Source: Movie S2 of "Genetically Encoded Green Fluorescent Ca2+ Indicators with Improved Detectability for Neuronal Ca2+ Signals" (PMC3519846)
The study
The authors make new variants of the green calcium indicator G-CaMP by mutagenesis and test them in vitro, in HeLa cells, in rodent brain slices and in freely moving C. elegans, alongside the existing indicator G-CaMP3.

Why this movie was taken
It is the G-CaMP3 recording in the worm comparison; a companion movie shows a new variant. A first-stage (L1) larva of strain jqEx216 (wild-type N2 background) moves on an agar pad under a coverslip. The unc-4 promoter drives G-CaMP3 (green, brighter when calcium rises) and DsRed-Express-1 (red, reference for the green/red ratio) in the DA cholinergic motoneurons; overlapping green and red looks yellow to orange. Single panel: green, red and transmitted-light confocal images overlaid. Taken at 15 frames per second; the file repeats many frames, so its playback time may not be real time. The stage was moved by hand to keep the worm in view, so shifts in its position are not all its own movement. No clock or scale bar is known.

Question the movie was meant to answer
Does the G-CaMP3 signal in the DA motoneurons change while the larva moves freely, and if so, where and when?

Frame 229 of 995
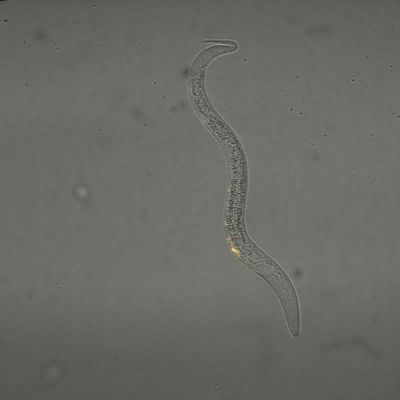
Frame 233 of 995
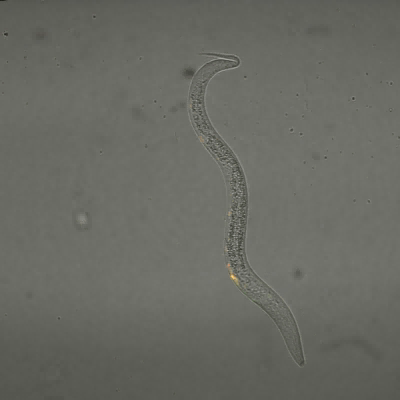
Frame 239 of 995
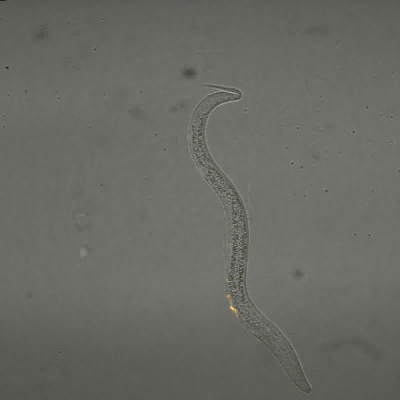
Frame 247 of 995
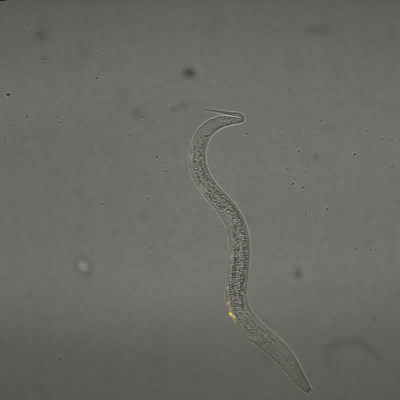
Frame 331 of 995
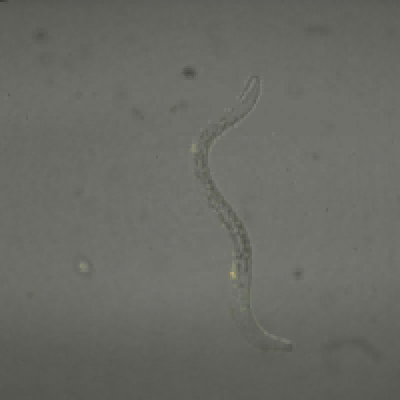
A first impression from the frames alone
During backing, each cell gains G-CaMP3 at or just after the dorsal-bend apex and loses it in the ventral bend. Seen: the leading posterior cell turns G-CaMP3-rich as it rides through the dorsal bend (313-341), stays high just behind it (370-455), and weakens once in the ventral bend (483-512). The cell behind the anterior cluster and then the cluster's front cell turn G-CaMP3-rich as they reach and pass the dorsal bend (483-597). The cluster's earlier modest gain (199-228) also came at a dorsal bend, before the posterior cells rose. This revises my summary: the tail-first order may be one animal sliding through a nearly fixed bend, with each cell reporting its own bend phase plus a lag. My argument from the new rear dorsal bend was weak, because at 569-617 the posterior cells still lie on its headward side and have not reached its apex. The same dorsal bend evokes no rise in forward crawling (767-966), so the signal would be direction multiplied by bend phase. Inference: rhythmic dorsal drive or stretch feedback, gated by the backward command, with indicator delay.

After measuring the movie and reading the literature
Larval motor neurons light in dorsal bends, backing
In two newly hatched worms, motor neurons thought to serve backward movement gained calcium signal while the worm backed up, mostly while a dorsal bend lay over them, but the signal was not switched off by the opposite bend, and in one of the two worms a plain delayed response to backing explains the traces just as well.

The first reader claimed that, in backing, every labelled cell gains G-CaMP3 at or after its dorsal apex and loses it in the ventral bend. I straightened the larva in each clear frame and measured green/red and signed curvature at the cells, then did the same in Movie S1.

What goes against the claim comes first. Only 7 of 12 rises have their half-point at or after the cell's own apex. The anterior cluster rises before its apex and goes on rising in the ventral bend. Loss is not tied to ventral bending: decay constants are similar before, inside and after that bend and in dorsally bent cells, and S1 tail cells fade while still dorsally bent. P1's late yellow colour partly reflects DsRed doubling. Most important, backing alone with a free delay per cell fits as well or better in all six S1 cells and in the main cluster.

What survives is narrower. Bends run tail-to-head from about frame 125 to 605, so the animal backs. Ten of 12 half-rises fall while the cell is in a dorsal bend. The main movie's three single cells, P2, P1 and M, are better explained by backing times dorsal curvature than by delayed backing (0.95 v 0.73, 0.96 v 0.78, 0.87 v 0.82), unless backing is also allowed to end about 200 frames early for P2 and P1. M rises twice, although the first rise is half complete only as that bend leaves it. One shared time constant and offset, fitted on one animal, predicts the other better than undelayed backing does (0.85 v 0.70; 0.81 v 0.62).

Direction matters for the one clean case. P1, near baseline, sits in a forward dorsal bend as strong as the earlier one and stays at about 0.4. That is one cell in one bend. Other cells in forward dorsal bends were already decaying, and one noisy S1 cell had a slight upward slope.

The cause is untested. Command rhythm, stretch feedback and a simple delay cannot be separated here, and a headward offset equals a delay when the wave moves headward.

The source paper shows one DA7 trace per indicator and peak sizes, without bend or direction. Dorsal-phase DA4 activity (PMC3182168) and A-type oscillation in backing (PMC5780044) are known. The possible contrast is the forward silence, since Faumont saw A-type oscillation in forward crawling. This is a modest new case in L1 larvae, in one bout from each of two animals.

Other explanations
1. Backing command with cell-specific delays: fits S1 fully (R2 0.84-0.96) and the cluster (0.94); fails main P2, P1 and M unless its end is also free. About 0.3.
2. Dorsal bend regardless of direction: mean R2 0.60 and 0.68; P1 flat in a forward dorsal bend. About 0.03.
3. Active loss by ventral bend: no faster decay there; S1 tail cells fall in dorsal bends. About 0.05.
4. Focus, motion or compression artefact: red varies, but P1's G/R rises several-fold while its red stays 426-477 (frames 240-400), and the gain repeats in S1. About 0.03.

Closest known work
Nearest: PMC3182168 (opened; Faumont 2011): in freely crawling worms DA4 oscillates in phase with dorsal bends. Same: dorsal phase. Differs: A-type cells oscillated in forward crawling too (9 neurons in 9 animals); here 0 of 1 clean forward test shows a rise.
PMC5780044 (opened; Gao 2018): A-type neurons are oscillators for backing; DA7 antiphase to VA10/VA11, VA11 precedes VA10. Differs: premotor interneurons and B-type neurons ablated.
PMC6173582 (opened): AS neurons follow bends in both directions; cites Haspel 2010, Kawano 2011, Qi 2013 for higher A-type activity in backing (those not opened).
PMC3240509 (abstract only): L1 forward model.
Left as new: several presumed DA cells at once in intact L1 larvae, in one backing bout in each of two animals.

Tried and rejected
First report claimed the bend model beat backing alone in general; the delay-free rival removed that for S1. A general tail-to-head order was dropped: in S1 the mid-anterior A3 half-rises at 362, before tail cells P2 (373) and P1 (425). That fits separate bends but also cell-specific delays. First midline tracing short-cut through the folded tail and head contact; replaced. Posterior curvature near 355-378 and 405-468 (main) and 440-490 (S1) is interpolated because the tail loop breaks the midline. A4 not separable from the cluster; M unmeasurable after 900. Tests that cannot be run: many bouts, raw channels, faster indicator, perturbation, cell identity. Shifting the backing window by 30-60 frames keeps the model order against undelayed backing in both movies. No open L1 DA-imaging paper found.

